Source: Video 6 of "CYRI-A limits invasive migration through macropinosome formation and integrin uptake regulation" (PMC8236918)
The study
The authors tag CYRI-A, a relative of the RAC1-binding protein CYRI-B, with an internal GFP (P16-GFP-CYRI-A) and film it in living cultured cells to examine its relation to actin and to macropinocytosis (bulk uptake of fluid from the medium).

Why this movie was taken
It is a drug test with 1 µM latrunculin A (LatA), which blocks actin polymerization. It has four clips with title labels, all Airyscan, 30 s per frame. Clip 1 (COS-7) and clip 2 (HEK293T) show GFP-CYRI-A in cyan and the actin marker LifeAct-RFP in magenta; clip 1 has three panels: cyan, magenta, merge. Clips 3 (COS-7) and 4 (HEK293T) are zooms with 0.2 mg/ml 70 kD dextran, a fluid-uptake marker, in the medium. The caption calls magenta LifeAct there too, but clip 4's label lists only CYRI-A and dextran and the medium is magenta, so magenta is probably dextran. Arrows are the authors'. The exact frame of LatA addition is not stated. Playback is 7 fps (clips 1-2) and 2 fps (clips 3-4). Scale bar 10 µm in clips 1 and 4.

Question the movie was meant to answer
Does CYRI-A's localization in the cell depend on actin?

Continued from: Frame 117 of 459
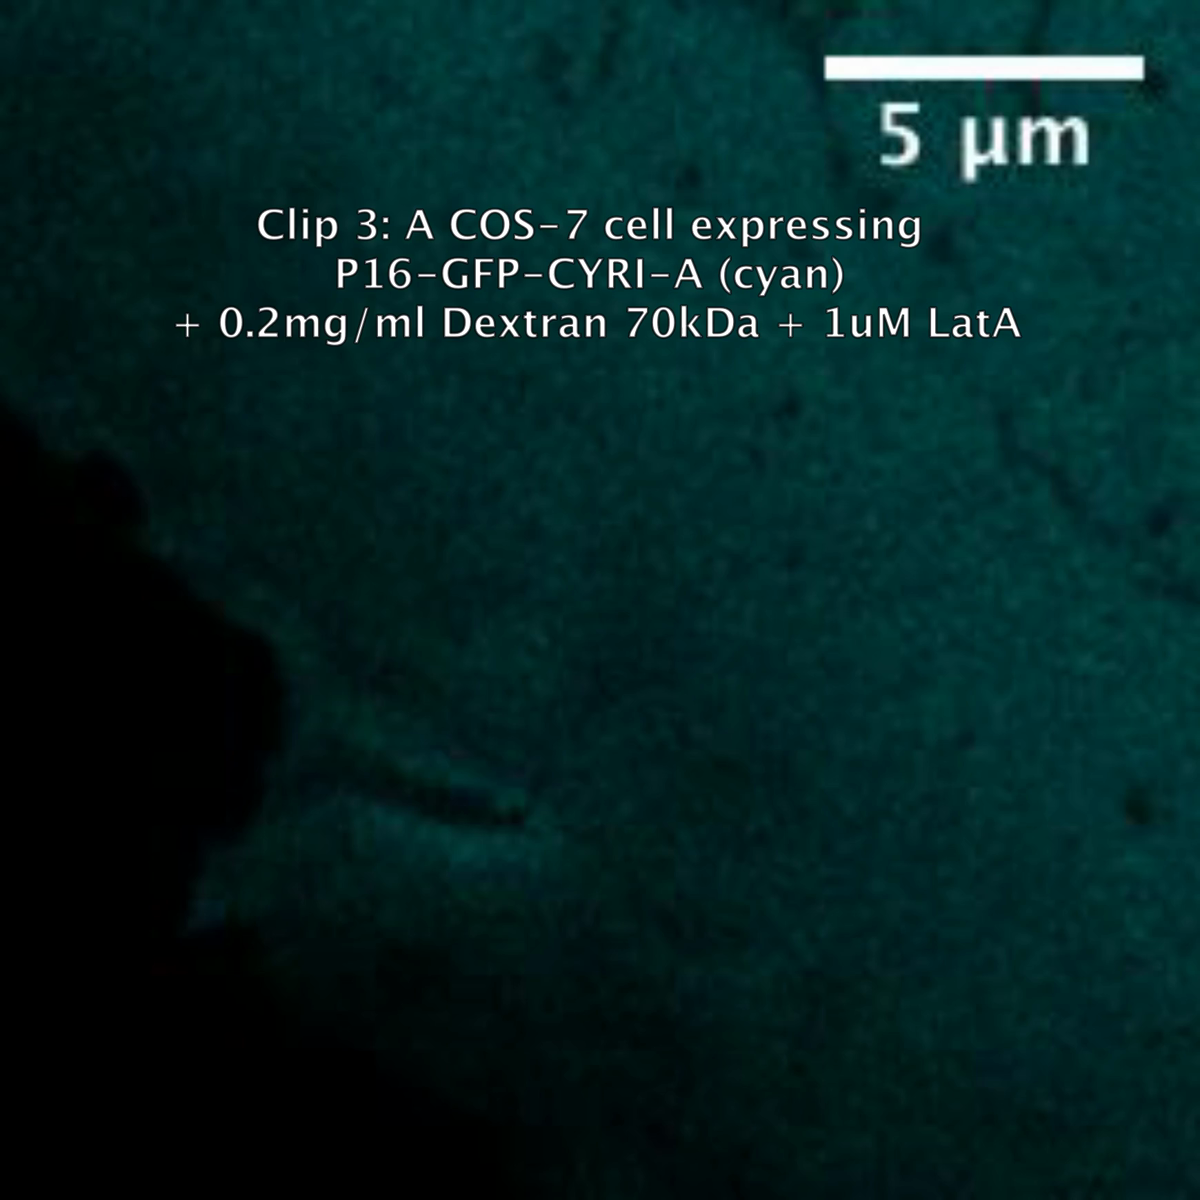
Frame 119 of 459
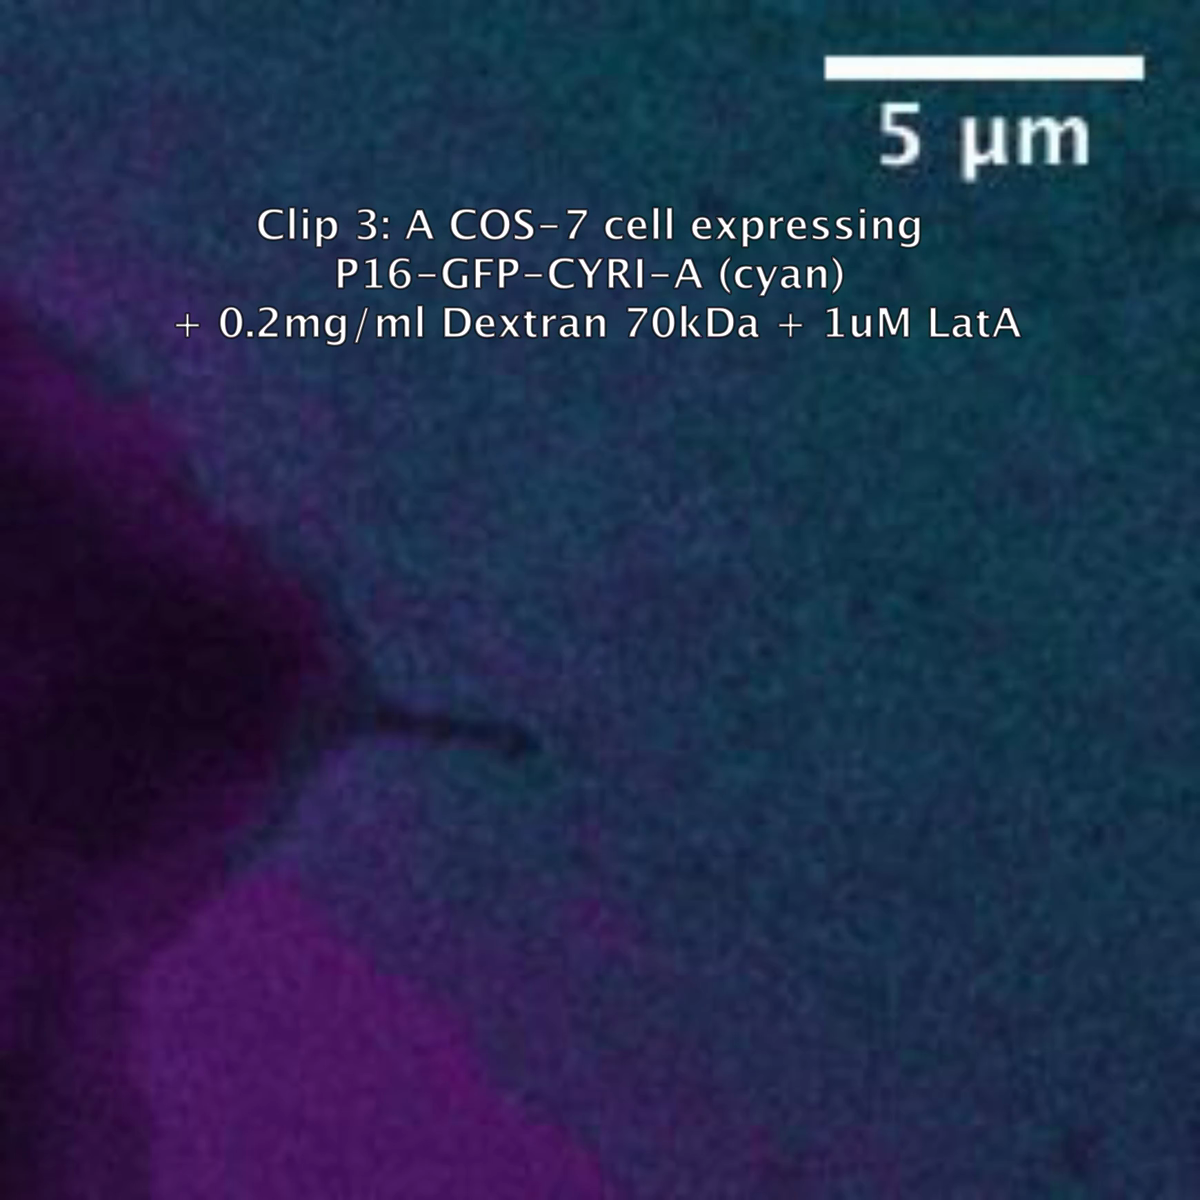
Dextran has now reached this COS-7 cell, appearing in a single step. It floods one patch of medium beyond the margin and overlaps the thin cell edge, probably as fluid above or below the cell within the optical section. If LatA came with it, the earlier concave margin predates the drug and is no evidence of LatA action.

Dextran also corrects two readings: most of the supposed bare substrate excludes it, so a neighbouring cell without visible CYRI-A probably lies there, and the slit excludes it too, so an open, fluid-filled cleft is unlikely. The slit joins that dextran-poor region, so it could be a thin process of the neighbour indenting this cell.

CYRI-A remains cytosolic. Its band along the slit has faded to a weak patch near the inner end, although a simultaneous shift in position and signal, perhaps from refocusing, may contribute. Faint, irregular dextran patches near the margin have no CYRI-A coat, so no macropinosome is evident.

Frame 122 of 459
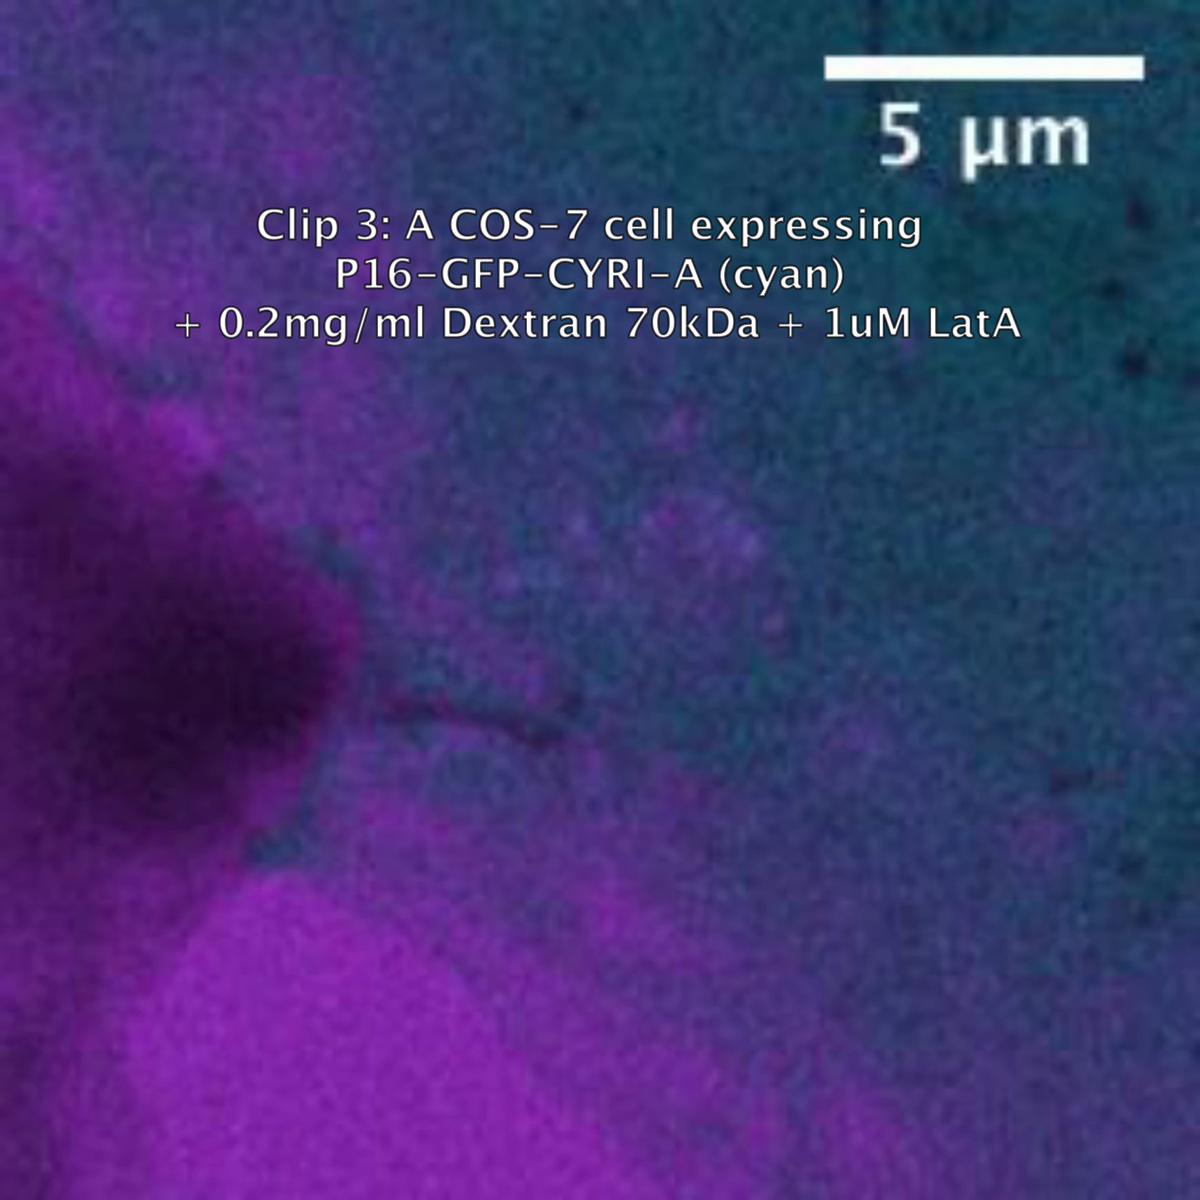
Dextran is still equilibrating around this COS-7 cell. From one time point to the next the signal rises strongly in the pocket of medium and across the thin cell edge. That is too abrupt and broad for macropinocytosis, and probably reflects dextran mixing in and seeping above or beneath the cell. Sharper organelle gaps suggest focus changed too.

The probable neighbour still excludes dextran, but over a smaller area, as if fluid is reaching around it or it has lifted or rounded up. The slit is fainter and its outer end no longer clearly joins that region, which weakens the idea that it is the neighbour's process.

Faint dextran patches, including a cluster about 2 µm across, now overlie the cell interior. They could be swallowed fluid or fluid trapped in surface folds. CYRI-A remains cytosolic and forms no clear coat around them; one faint ring-like CYRI-A patch beside the slit is barely above background. Actin dependence remains untested here.

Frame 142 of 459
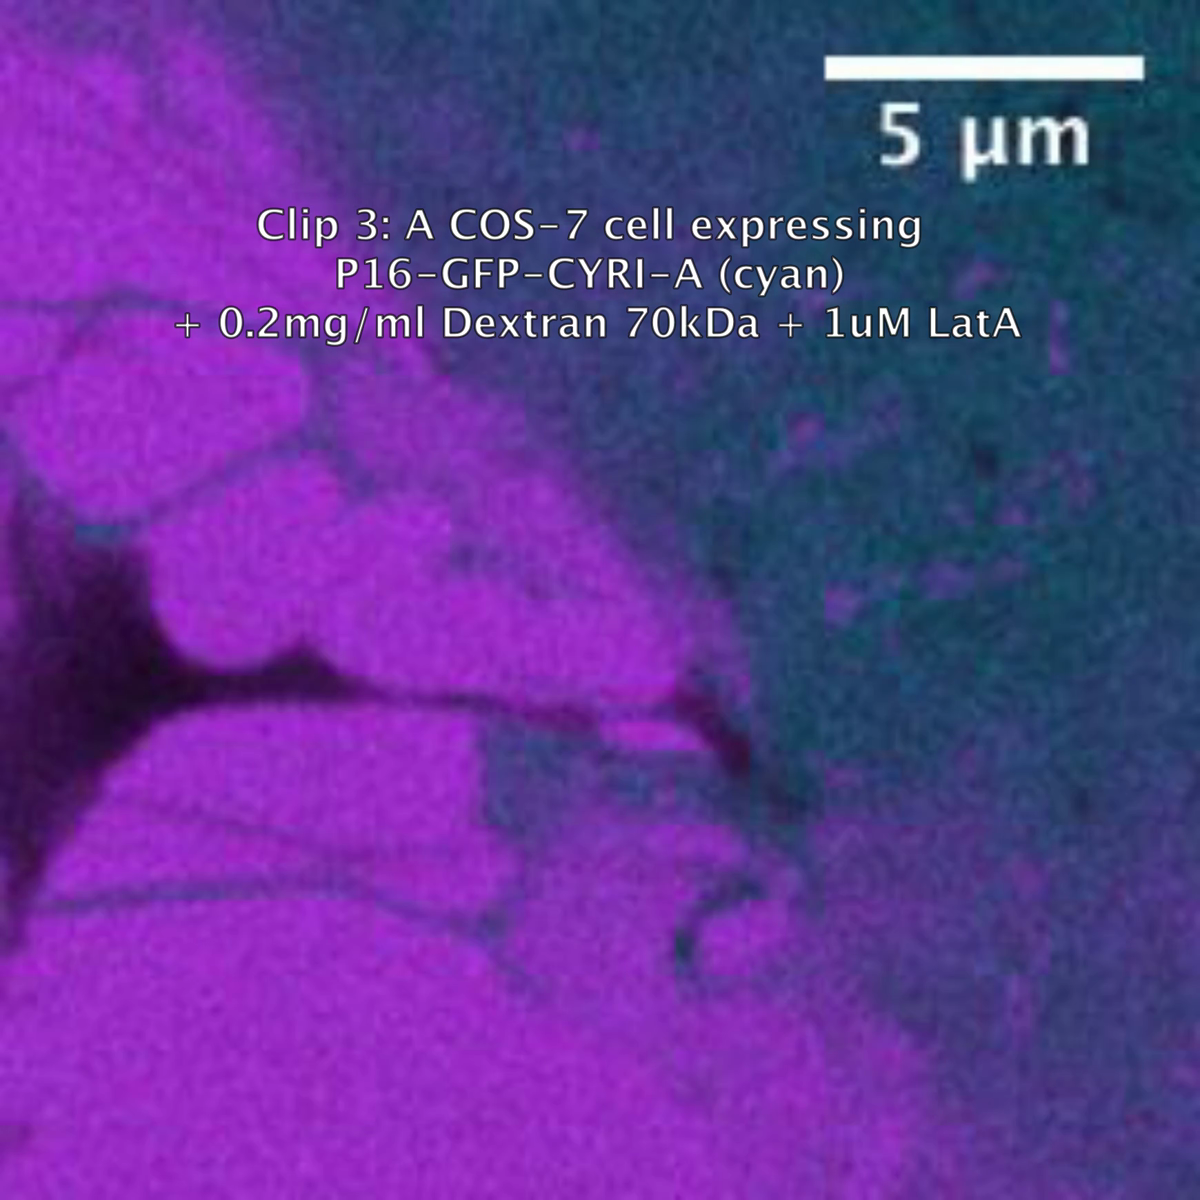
The COS-7 cell now collapses away from its neighbour, much as LatA-treated COS-7 cells did in clip 1, so the drug is probably acting, though actin is not labelled here. Little moves at first; then, within roughly a minute, the margin pulls back about 6 µm. Dextran floods the vacated space, crossed by thin CYRI-A-containing strands that look like retraction fibres still held by adhesions.

The neighbour, which excludes dextran, narrows to a process running to where the slit was. This restores the reading I had weakened: the slit was probably its process wedged into this cell.

Inside the cell, the hazy dextran cluster gives way to small separate spots and short tubules, some over 1 µm long. They could be internalized fluid or folds of slackened membrane. Faint CYRI-A streaks seem to run beside some, hinting at recruitment, but no clear coat is resolved. A CYRI-A-containing hook around a dextran pocket at the margin resembles a cup, but is more likely cytoplasm left by retraction.

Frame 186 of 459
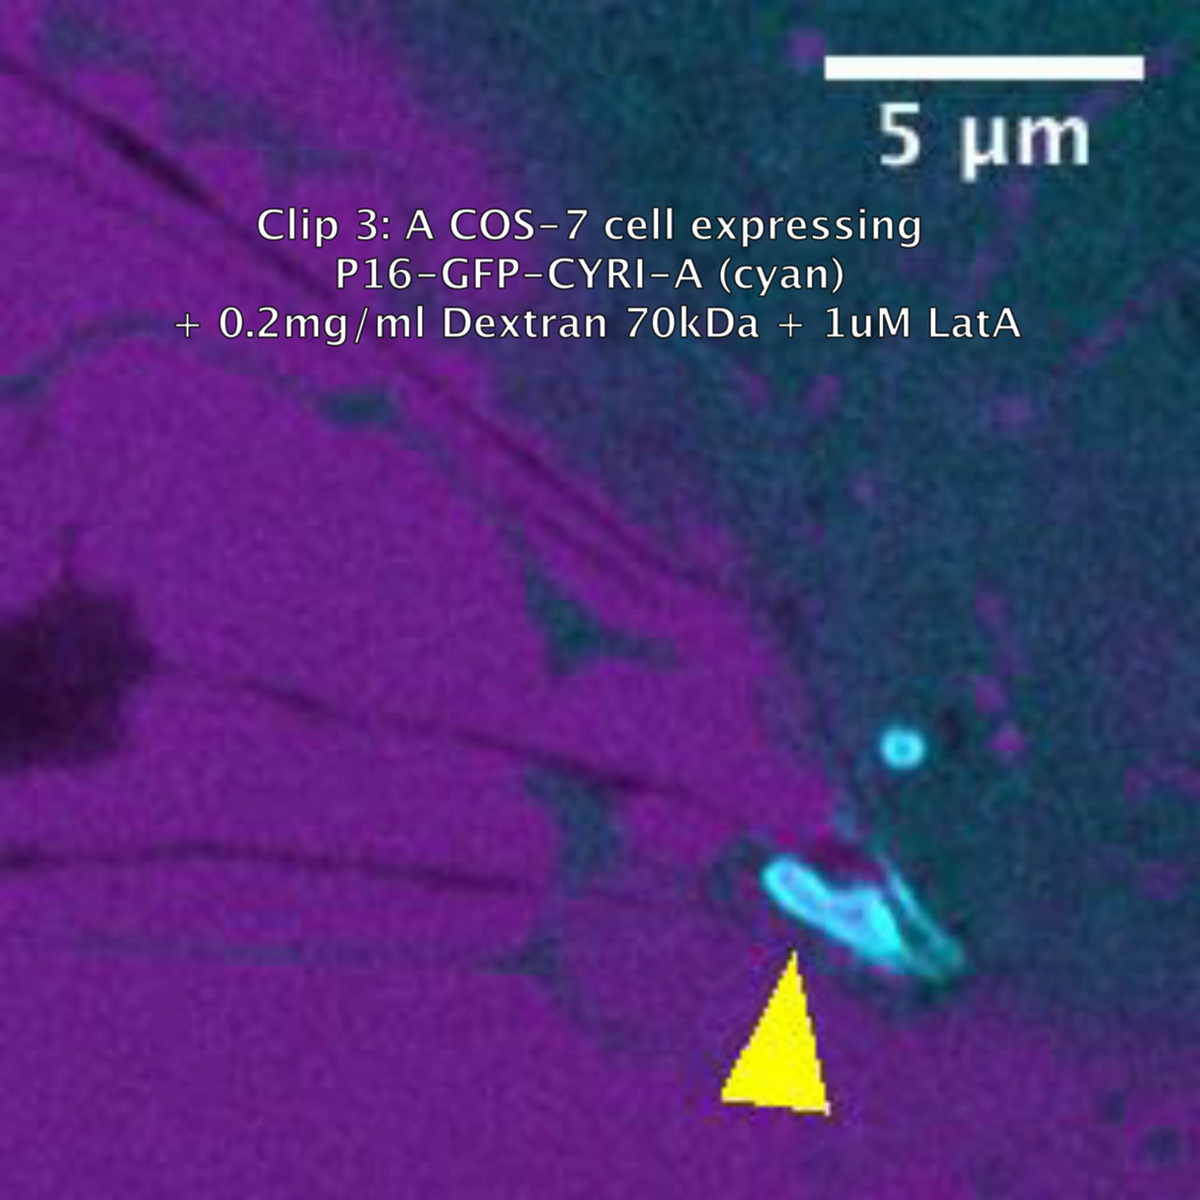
CYRI-A now concentrates strongly on membranes in this COS-7 cell under LatA, adding to the coats seen in clip 2 after its visible actin was lost. Where the neighbour's retracting process still touches the cell, CYRI-A gathers first as a pale patch, then as one or two bright spots, including a round one about 0.6 µm across that carries dextran, while a spot at the process tip does not. The round one keeps its coat for two time points before fading. By the end there is an elongated CYRI-A-lined compartment about 3 µm long beside thin loops, plus a separate ring of about 0.7 µm deeper in the cell.

Dextran in both the compartment and the ring reaches roughly half the level of the medium. The compartment may still open to the medium, but the ring is more likely a closed vesicle of swallowed fluid. Slack membrane folding inward as the cell shrinks could form such pockets, and CYRI-A could then bind active RAC1 there; both steps are guesses. Unlabelled residual filaments remain possible. Both cells keep retracting, leaving strands. The medium's dimming is probably bleaching, not uptake.

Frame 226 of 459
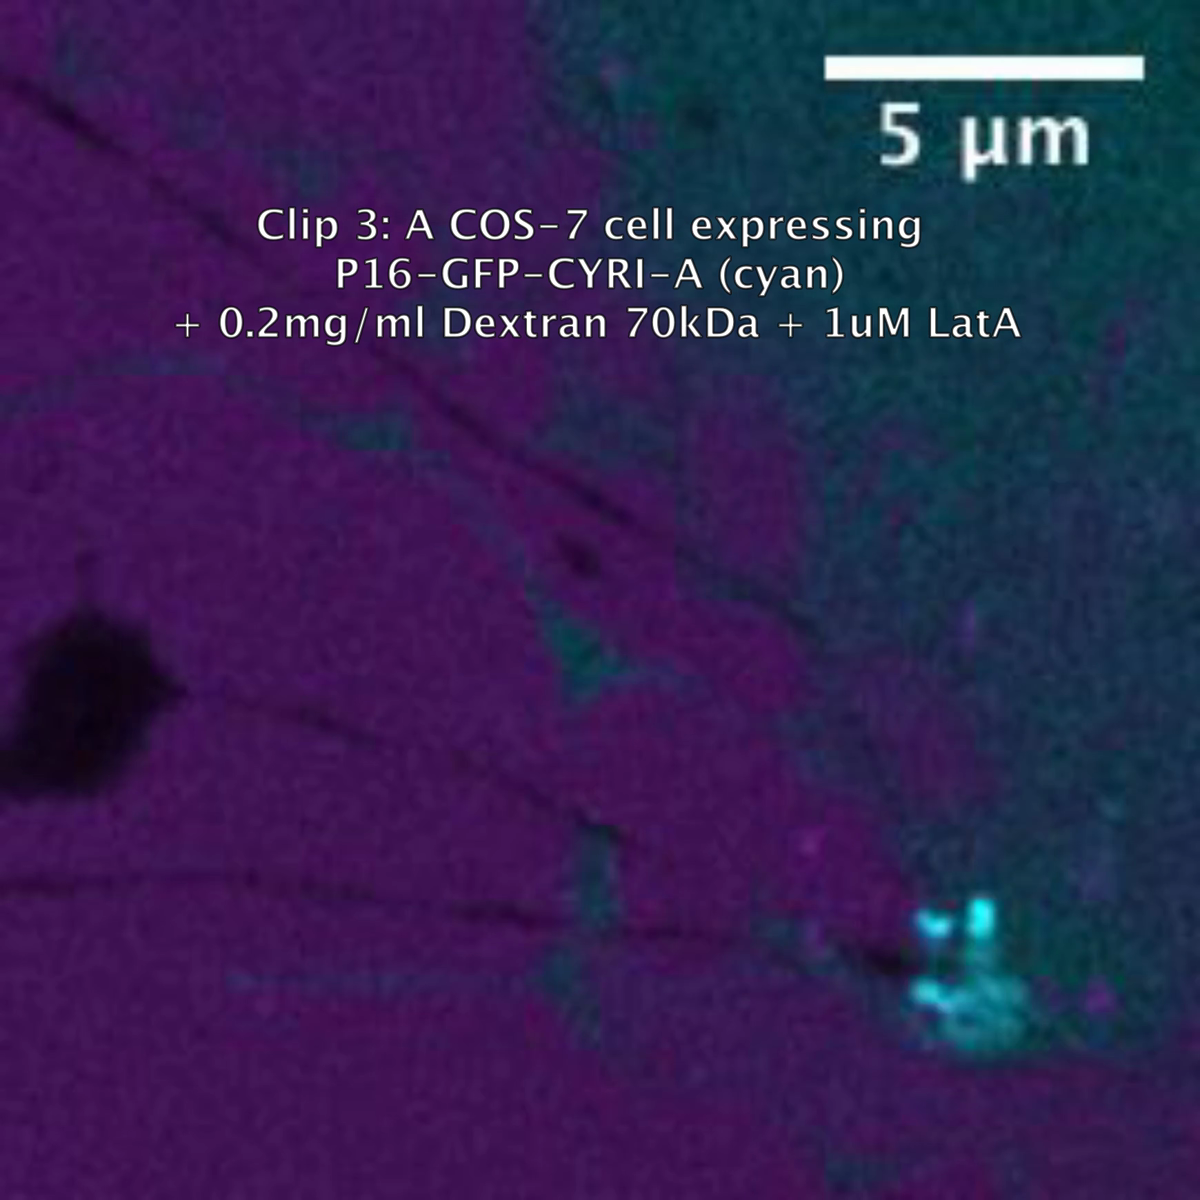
CYRI-A keeps binding and leaving membranes in this collapsing COS-7 cell, so under LatA its recruitment is repeated rather than one lasting deposit. The elongated compartment loses its strong coat first, leaving pale small rings and then no traceable dextran-filled body; it may have fragmented, emptied back to the medium, or left focus. New CYRI-A-rich spots and a short tubule-like chain then appear deeper in the cell, dwindle to a single spot and vanish. The thin loops last longer, then become a tangle where the neighbour's process ends. A bright spot flashes further inward for one time point, and bright spots light up at the process end again.

In untreated cells, other work shows CYRI-A on closing macropinosomes only transiently (PMC10212538), which this resembles. Local RAC1 activity on folding membrane could drive each pulse, but that is a guess. The hotspot shifts inward by roughly 1.5 µm beyond the drift of the whole field as the margin slowly retracts, so slack membrane probably gathers there. Fluid content is mixed: the bright chain shows no dextran above the cytosol, while a pale body near the margin and the last fading spot do contain some. Part of this CYRI-A membrane therefore carries fluid, and part may be tubules or other endosomes.

